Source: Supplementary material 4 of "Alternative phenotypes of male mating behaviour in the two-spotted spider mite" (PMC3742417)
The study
The authors film adult males around a female in her last, immobile moulting stage (teleiochrysalis), before she emerges as an adult. Males of this species are known to mount and guard such females and to fight over them, using first legs, stylets and pedipalps. The authors compare behaviour between individual males.

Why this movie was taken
It is one of four example films of male behaviour before mating. It shows live mites on a leaf, in one panel, in natural colour under a microscope, with no stain, fluorescent marker or experimental treatment stated. In the paper's recordings, about 100 males and one teleiochrysalis female were placed on a 1.5 cm piece of kidney bean leaf, an unnaturally male-rich setting; it is not stated whether this clip comes from exactly that set-up. Recordings were either continuous or time-lapse; which applies here, the frame interval and the scale are not given.

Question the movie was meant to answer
What does a male at the female do over time, and how do he and other males behave when they come close to each other?

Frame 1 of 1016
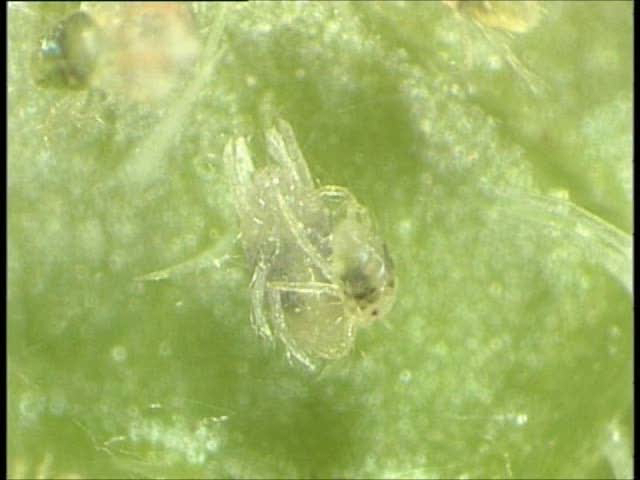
The scene holds an immobile female two-spotted spider mite in her last moulting stage, and a male that has settled against her. A teleiochrysalis builds her adult cuticle beneath the old one. In spider mites, air entering between the two layers late in this stage gives a silvery look, and she can mate soon after the old skin splits. Because the first mating usually fathers most or all of her daughters (sons come from unfertilised eggs), a male gains by arriving early and staying. Known cues that hold him include her odour, contact chemicals and silk. Rivals may be met with forelegs, stylets and pedipalps, so the movie asks how long he stays and how he treats other males.

Here the pale, glassy body with paired legs held stiffly forward and others folded back is most likely the female in her moulting posture. The smaller body pressed along her flank, with dark patches that are probably gut contents seen through the cuticle, is probably the guarding male, his thin legs laid across her. The overlap of two transparent animals makes the assignment of some legs uncertain. Other bodies, probably mites, lie at the edges of the field, but none touches the pair. One frame cannot show whether he is resting or active, nor how close she is to emerging.

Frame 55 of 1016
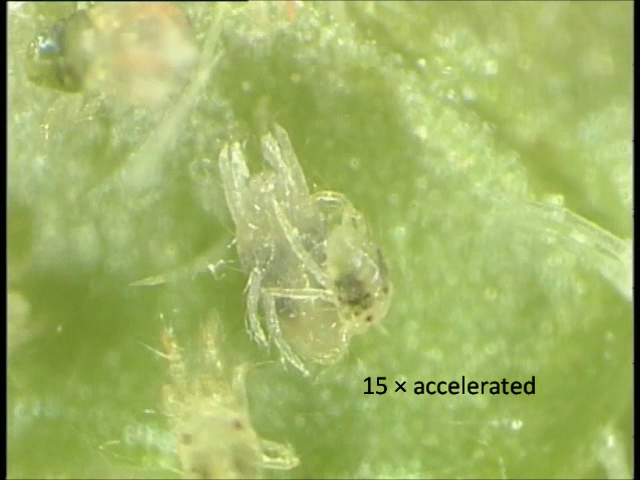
The male holds his post and the female stays in her moulting posture, while other mites now walk close to them. The smaller animal keeps the same place along her flank with his legs still laid across her, which fits quiet guarding. Because playback is 15 times faster than life, this stillness is longer than it looks.

A mite with dark gut patches comes up to a nearby leaf hair and is gone from there by the next view. A mite now stands behind the pair with its forelegs extended in their direction and its paired red eyespots visible. It could be the same animal or a second one, and its sex cannot be read from this partial view. The forelegs of spider mites carry touch and chemical sensors, so it may be sampling silk or female odour, or simply passing. It makes no clear contact, and the guard neither turns nor raises his forelegs. At this distance he has probably not detected a rival, or does not treat it as one.

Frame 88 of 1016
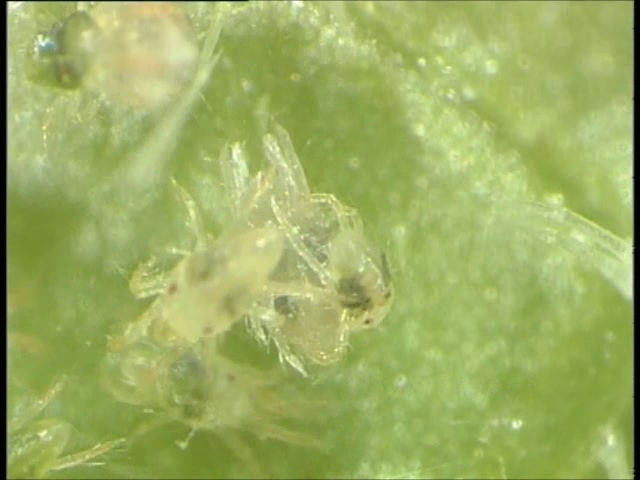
The guarding post now draws a persistent visitor, and the guard keeps it through prolonged contact. The mite that stood behind the pair walks up and settles at the female's hind end, its forelegs laid over her and reaching the guard's head. Its tapered hind body marks it as most likely an adult male. It holds there for some twenty frames of 15-times playback while another mite passes along the guard's outer side and a third crosses the female's forelegs, so it is probably testing female or guard by touch and taste, though stylet probing is too fine to see here.

The same visitor then rounds the guard's head, climbs over his body and walks on across the female's front half, so almost every part of the guard's post is touched. By the end it is coming off her far flank, facing away, its front end close to another mite; that could be a scuffle or a chance meeting in a crowd.

Throughout, the guard neither leaves nor clearly raises his forelegs. Such calm resembles the non-fighting or 'sneaker' tactic known in this species, in which guards ignore other males (PMC6894581), though one guard in a crowd cannot be classified from this alone.

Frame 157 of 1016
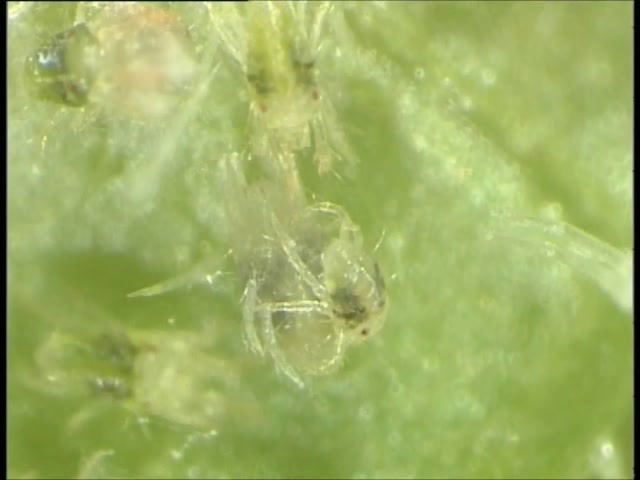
The guard keeps his place while visitors walk over and around him, and none displaces him. The two mites in front-to-front contact leave the female, so that encounter did not grow into a lasting fight beside her, though who won, if anyone, was not seen. A dark-patched mite next reaches the female's flank with its forelegs, climbs across her front legs and over the guard's hind body, comes down along his outer side and rounds his head behind the pair, a nearly full circuit. Other mites then come to and cross her front, and finally one faces her outstretched legs with its own forelegs at or over them. Some may be repeat visits by the same animals.

Foreleg contact fits sampling of her cuticle or silk by touch and chemical sense, but the circuit shows that walkers also treat the pair as ground to cross. The guard's legs stay draped over her, with no clear turn or lunge even when walked on, so his tolerance looks more consistent, perhaps because such visits do not threaten his hold. The female's old skin shows no split, so guarding still precedes any chance to mate.

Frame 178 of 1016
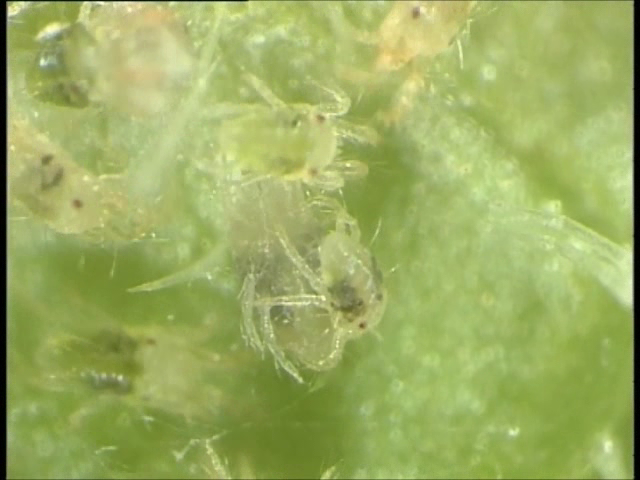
The guard keeps his post as traffic passes down the female's far side and over her front. The mite that faced her outstretched legs walks down the flank opposite the guard, then away past her hind end, where it pauses with its hind legs trailing toward the pair. It hardly stops at her forelegs or flank, so the earlier foreleg contact was probably little more than a check in passing.

A greenish mite then approaches from the side, brings its front end to her stiff forelegs, climbs across them and faces out past her. One of its forelegs reaches out to the legs of an orange-tinged mite just beyond and then draws back. Foreleg touching is how spider mites probe each other, and fighting males also use it as a threat, but neither animal presses on, so this looks like brief mutual checking. Its sex is unclear, and it makes no turn toward the guard. A second orange-tinged mite comes into view nearby, and a blurred neighbour has stood still behind the pair for most of this stretch.

The guard's legs stay draped over her, again without a visible strike, and her old skin remains unsplit.

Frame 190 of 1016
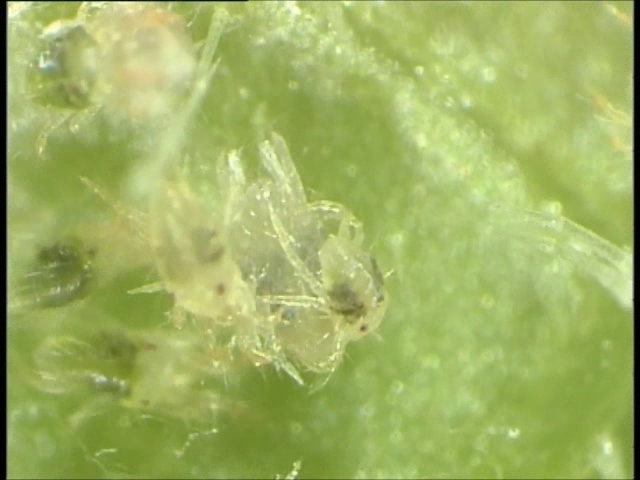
The guard keeps his post as visitors work their way around both sides of the pair. A slim greenish mite next stands at his outer side, facing toward the female's hind end, with legs reaching over or onto him and her, and a similar mite is soon walking away. If this is the one that crossed her forelegs, it did turn and pass along the guard, so my earlier reading of a straight crossing was incomplete. Its narrow body suggests a male.

A yellowish mite then climbs over her forelegs, and one like it comes to the flank opposite the guard. It is still there in the last views, its front end at her folded legs, where the guard's own leg tips lie. It may be sampling her cuticle or silk, or touching the guard's legs, but stylet or pedipalp use cannot be resolved.

The guard shows no visible strike or turn. Perhaps he is saving effort until a rival tries to dislodge him. No split shows in her old skin.

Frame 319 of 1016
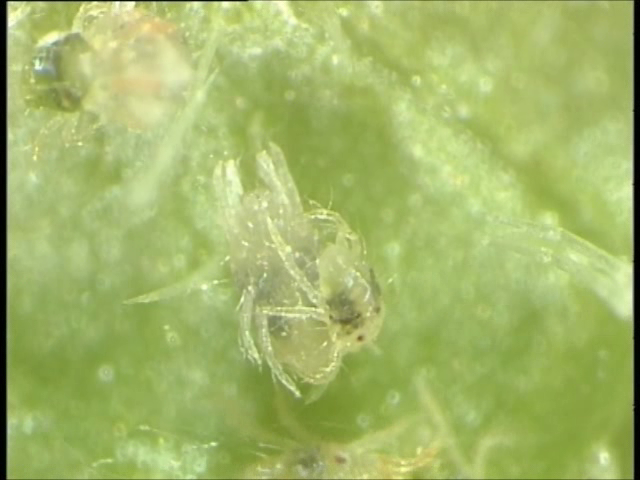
The guard first sits through the last of the crowd and is then almost alone with the female. The yellowish visitor walks on down her flank and past her hind end, where it pauses facing away, its hind legs stretched back to her folded legs, before moving off. A dark-bodied mite with orange forelegs meanwhile comes up to her front, climbs over her stiff forelegs and leaves. The guard makes no visible turn or strike at either, so both departures look voluntary rather than forced.

The scene then changes abruptly, probably at a cut, and playback switches to real time, so his stillness from here covers only seconds and says less about endurance. With the visitors away, the paired legs folded back along her flank stay in place, which supports reading them as hers, in the moulting posture of two leg pairs forward and two back.

A mite now stands just beyond her hind end and edges forward, its body pointing across the pair, so it may be sampling the leaf and silk or passing by. The guard's head lies at this end, so he is well placed to meet it. His body shifts very slightly at most, and her old skin remains unsplit.

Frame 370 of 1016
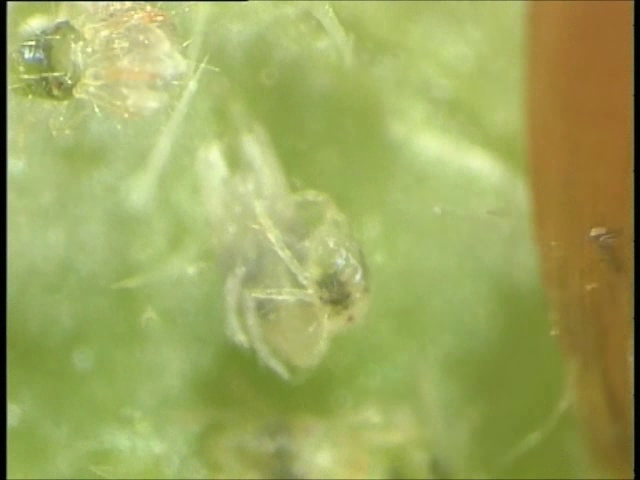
The guard keeps his hold while a neighbour waits just behind the female and, at the end, a large object enters on his open side. That object is opaque, has no legs or joints, and is far too wide to be a mite's limb; it is probably a hand-held tool, perhaps to move an animal or test the male's reaction. It has not touched the pair, and the guard shows no flinch or turn. His legs stay draped over her in the same arrangement, and the small shifts of the whole scene are camera and focus changes rather than walking.

The mite beyond her hind end edges slightly closer early on, then stops without reaching her or the guard. It may be resting, or sampling silk and odour, but its pause is not evidence that the guard repels it.

His stillness could mean he has not sensed the object, or that he stays put despite it. The female's old skin shows no split.

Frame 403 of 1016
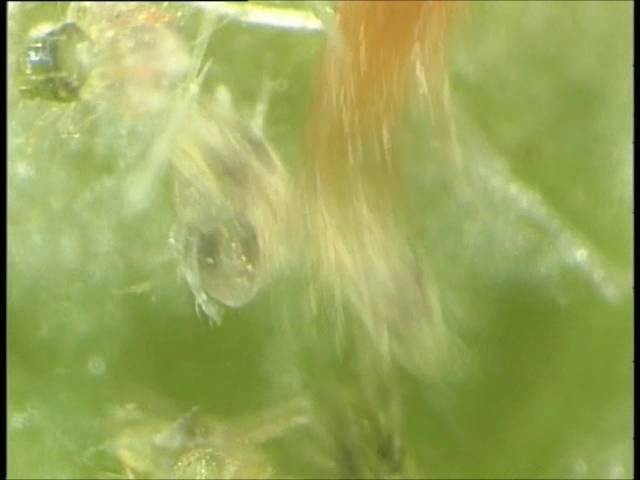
The guard is now challenged at close quarters with a live mite brought in on a fine brush. This matches the 'brush test' used elsewhere in this species: a male is lifted on a moist brush and made to confront a guard, who counts as a fighter if he raises his first legs and threatens, or as a sneaker if he does not respond (PMC6894581; PMC5513254).

While the bristles only hover and draw back, the guard slightly re-sets the legs he lays on the female but neither turns nor leaves, so he may have felt something without treating it as a rival. The brush then returns with a dark-patched mite at its tip, its legs spread forward and its head against or very close to the guard's. The bristles sweep through almost at once.

In the last view the guard is no longer on her flank, the female has been shoved relative to the leaf, and a blurred dark-patched body lies over her front. Bristles and speed hide whether he was pushed there or sprang there himself. She stays in her folded posture, as expected in moulting arrest, and her own dark body patches now show. Her post is therefore disturbed, but not shown to be empty.

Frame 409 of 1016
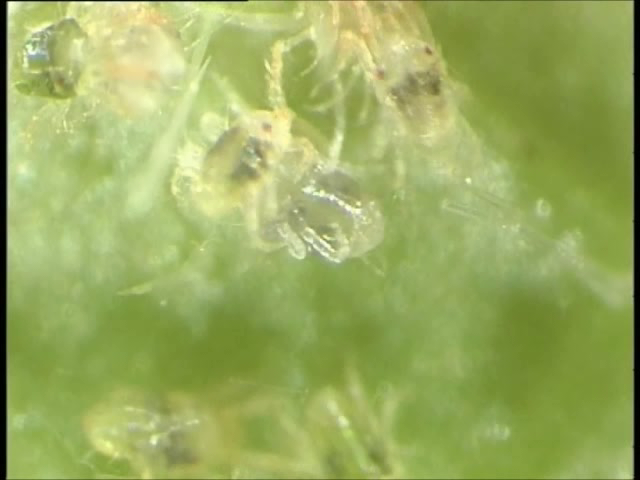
A male is in contact with the female, now facing the challenger instead of lying along her flank. As the bristles lift, one dark-patched mite lies over her front with its head toward the brush, and a second hangs among the bristles in the same attitude as the carried mite. By elimination the first is most likely the guard, who has moved from her flank to her front within a few frames at life speed. The sweep may have carried him part of the way, but his facing the brush suggests he also turned himself.

The brush draws back with the challenger still in it, several of its forelegs hanging toward the guard. The guard stretches up a foreleg, its tip close to or touching the challenger's legs. Raised first legs are the threat posture scored in this test, so he is now probably treating the other male as a rival, although being jolted could also make him reach out. No stylet or pedipalp strike is visible.

The female has been turned, which she cannot do herself. A long glassy limb runs from her up toward the bristles, probably one of her own stiff hind legs caught there. Bright lines along her legs may be air beneath the old skin or just glare, and no split is seen.

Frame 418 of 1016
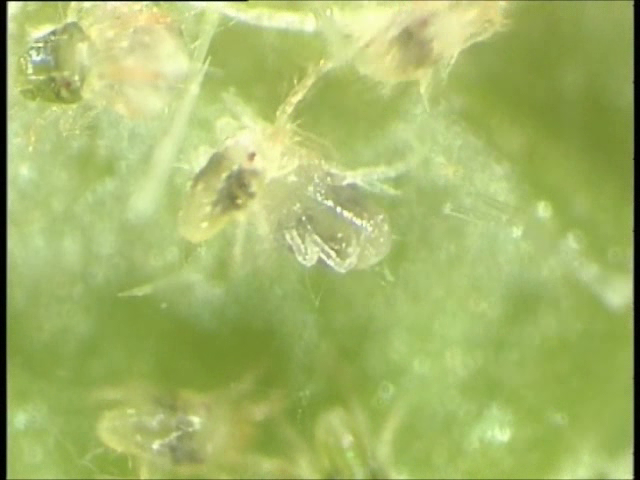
The guard keeps the female while the experimenter lifts the challenger away, so this confrontation ends without a visible fight. The second mite stays wrapped in bristles, its two eyespots on the side away from her, and it rises and swings out with the brush; its retreat is therefore not its own decision and cannot be read as losing.

The guard stays pressed to the female's front and his raised foreleg swings to follow the departing challenger, its tip close to or touching it. This is far more reaction than he showed to any earlier visitor, and it fits the fighter response in the brush test. It does not prove he would fight a freely walking male, because the brush also knocked him from his place, and the threat lasts only as long as the challenger is within reach.

The female rocks while the brush pulls, and the glassy limb that ran up to the bristles is then gone. Stiff, pale legs now jut from her far side instead, so that limb was probably one of her own hind legs, pulled out and released. She otherwise lies with her legs folded and no split visible, as an animal held in moulting arrest.

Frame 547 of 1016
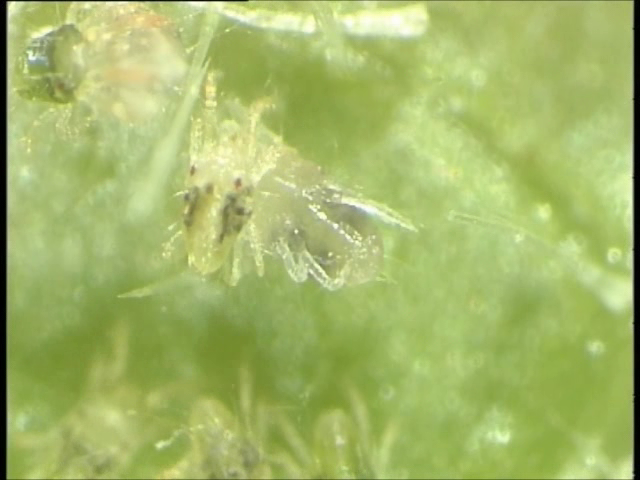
With the challenger gone, the male first settles over the female's front half, then turns to face outward while staying in contact with her. For most of this stretch, which plays at about life speed, he lies across her with his head and forelegs over her body and moves little, as a male does when resuming a guarding post or checking her cuticle by touch and taste. Near the end he pivots, so both eyespots show and his forelegs reach past her into open space. He may be scanning for neighbours or re-seating his grip; no rival is within reach, so it is not clearly defence, and he could yet walk off.

The stiff, pointed legs on her far side stay put as he turns, which confirms that they are hers and not his.

Farther off, one mite turns toward the pair and stops, and another arrives beside it. They may sense her odour or simply be resting. She remains folded, with no visible split.

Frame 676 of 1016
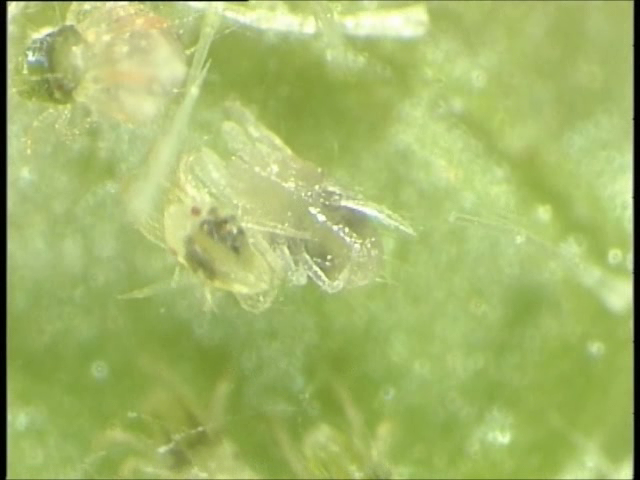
The male stays at the female but changes his hold, backing out from her front and turning until his head points away from her. At first he only sweeps his raised forelegs, probably sampling air, silk or the nearby leaf hair. He then draws back and pivots more quickly, so that his tapered hind end swings in beside her folded legs. Thin legs, probably his hind pairs, now reach onto her flank, while his forelegs seem lowered on the outer side. He may be bracing himself to keep contact with her while facing outward, but this could also be the first step of leaving, or just a change of footing after the disturbance.

His retreat uncovers her stiff, glassy forelegs, supporting the view that he had been lying over her front end. She remains folded, with no visible split.

Mites farther off walk and turn without reaching the pair. His pivot is not clearly aimed at them, so a response to rivals is unproven.

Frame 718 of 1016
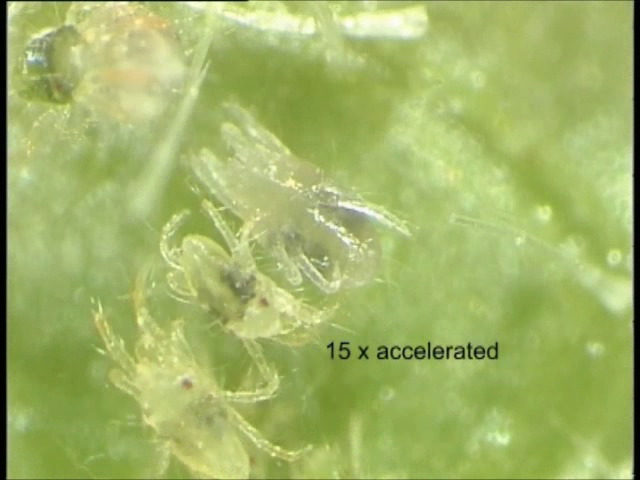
The male has come off the female's body but keeps station beside her, facing outward and probably holding contact through his hind legs. He makes only small shifts while playback is in real time; once it returns to 15 times life speed, he swings his tapered rear toward her and then turns so that his head points past her hind end. His hind legs reach back to her flank and folded legs. This favours bracing over leaving, my two earlier readings, and would let him feel her while his forelegs sample the approach side.

A yellowish mite of unclear sex then arrives close beside him. One of its legs appears to reach his front end, but its head and forelegs point another way, so this may be a brush in passing. He shows no lunge or foreleg strike, though brief actions could be missed at this speed. She remains folded and unsplit, so the reason to guard persists.

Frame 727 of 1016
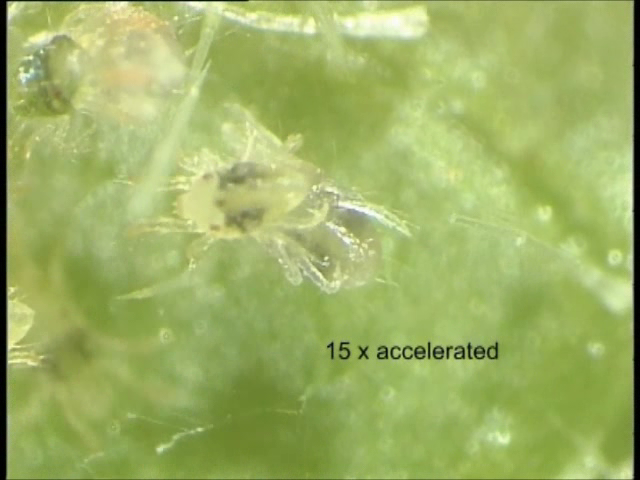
The male now turns to meet traffic and then climbs back onto the female, so he is behaving as an active guard again. The yellowish mite walks away from him without a visible clash, which supports a passing touch; the tapered hind body it shows as it leaves suggests it is a male.

A second mite, blurred because it lies at another depth, comes up on his open side. He swings from facing past her hind end to facing outward toward it, with forelegs reaching out and hind legs still on her. The visitor veers away and leaves. He may have sensed it through touch or leaf and silk vibration, and his stance may have deterred it, but no contact or strike is clear, and it could simply have been walking by.

He then backs over her front half, his head pointing toward the side where both visitors went. This supports bracing over leaving. She stays folded and unsplit.

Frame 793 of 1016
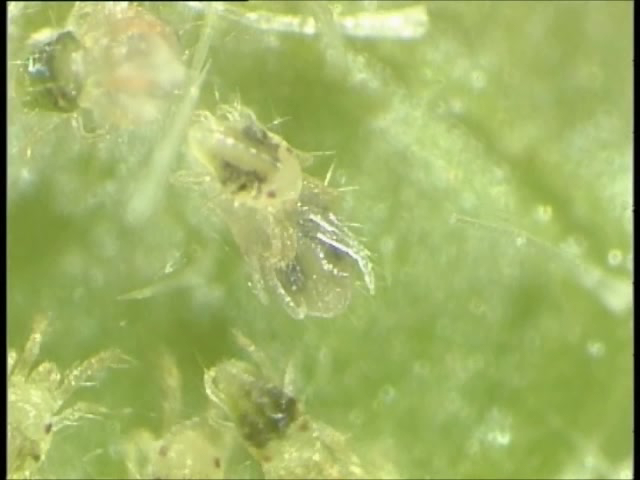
The male leaves and regains his post: he steps off toward traffic, then climbs back onto the female and faces inward. He first stands beside her by the leaf hair, head outward, while a mite walks up behind him with forelegs stretched toward his rear or the female. The visitor turns and walks off while he still faces the other way, so he did not drive it off by turning on it; if anything held it off, it was touch or odour, or it was only passing. He then turns along her front.

He next remounts her front half and pivots until his head points toward her hind end, forelegs on her, a posture that fits tasting and touching her cuticle and gripping her. As he settles in this position she is slowly swung round on the leaf. She cannot walk, so his pull is the likeliest cause, perhaps freed by the earlier loosening of her hold.

During this turn a dark-bodied mite comes past the leaf hair, brings its front end and forelegs close to her folded legs, and walks away past her rear. He neither lunges nor lets go. By the last view several mites stand nearby, perhaps drawn by her odour. She remains folded and unsplit.

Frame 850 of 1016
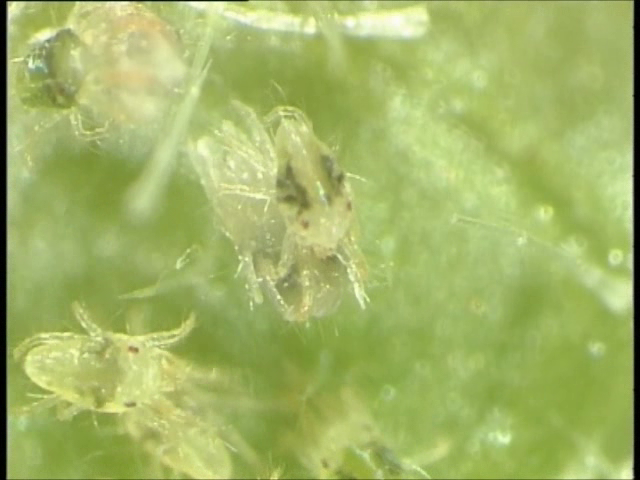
The male goes from shuffling over the female to settled guarding, in almost the same posture the guard held before the brush. He slides back from her front half along one flank, quickly at first, then hardly moves. He ends lengthwise on her with his head and forelegs over her hind end, her stiff, glassy forelegs uncovered in front. This weakens any idea that he was leaving. He probably finds this position by touch and contact chemicals. In other work, guarding males drummed on the female with their forelegs before her skin cracked, then used their pedipalps to pull off its rear half, uncover her genital opening and mate at once (PMC10391926), so this place could give him first access. The return to the same place fits one male throughout but does not prove it.

Beyond her hind end, a dark-bodied mite comes near and goes off without touching the pair. A yellowish mite walks in and meets or climbs over a stationary neighbour, perhaps by chance. The guard shows no turn toward either, and the nearby crowd is not converging on her. Her skin remains unsplit.

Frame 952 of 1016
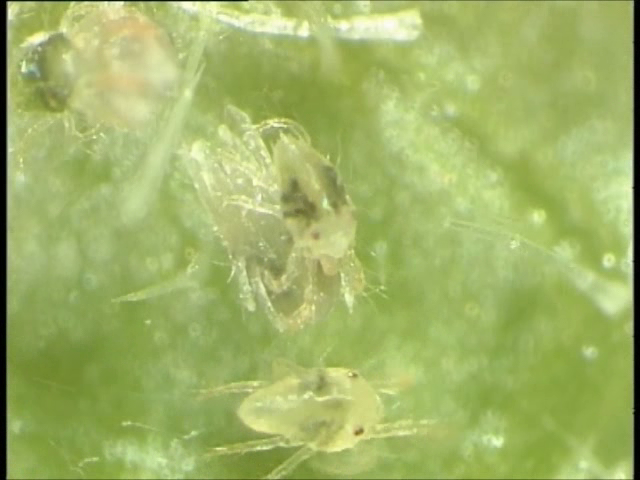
The guard keeps the female even when he is climbed over twice in quick succession, the strongest test of his hold since he settled at her hind end. A dark-patched mite first comes to the leaf hair beside her, forelegs stretched toward her flank, and draws back. A mite then climbs up from that flank, crosses her and the guard's hind body, and steps off his outer side. Almost at once a second climb starts from the same flank, by this or another mite: it passes close over or beside the guard's head and comes down over her rear, its hind legs trailing on the pair and its front end toward another mite. Both are blurred because they stand higher.

The climbers could be rivals trying to displace him or walkers crossing an obstacle; I see no grappling, raised foreleg or lunge, though a brief strike could be missed at 15 times life speed. He only shifts slightly, his head staying at her rear, so holding on, rather than chasing, probably keeps his place, and the reaction he gave the brush-borne male is not repeated here. A yellowish mite with a tapered hind body, probably male, then stands beyond her rear without touching the pair. She remains folded and unsplit, so his wait continues.

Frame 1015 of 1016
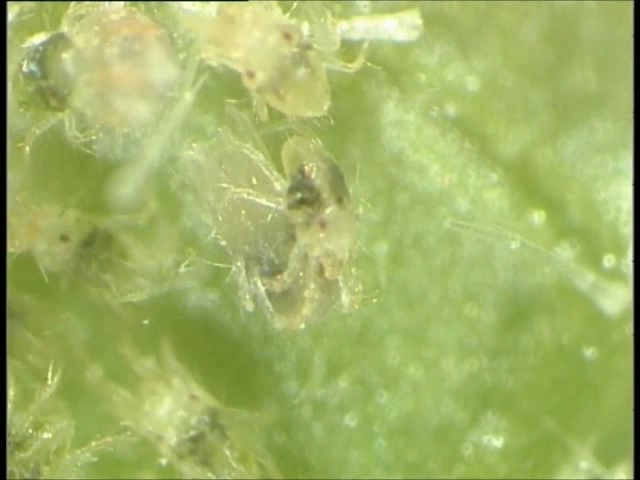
The guard finishes the movie still on the female, holding through one more wave of close passers-by. The yellowish, probably male mite beyond her hind end turns away and leaves, which supports passage rather than a challenge. A blurred mite then appears close to her rear and is soon gone. Another with a tapered hind body, probably a male, walks along the guard's outer side, close to his hind body, and on past her forelegs. Up to three more gather on her other flank and behind her, none clearly aimed at the pair. Several look blurred and have dark patches on the leaf beside them, probably shadows, so they may be walking above the leaf on silk.

The guard's head stays at her rear. His hind body looks shorter and more rounded as the visitor passes, perhaps raised or bent, though a focus shift could contribute. He neither chases nor visibly strikes. Her skin remains unsplit, so the movie shows persistent guarding but not whether he gains the mating.

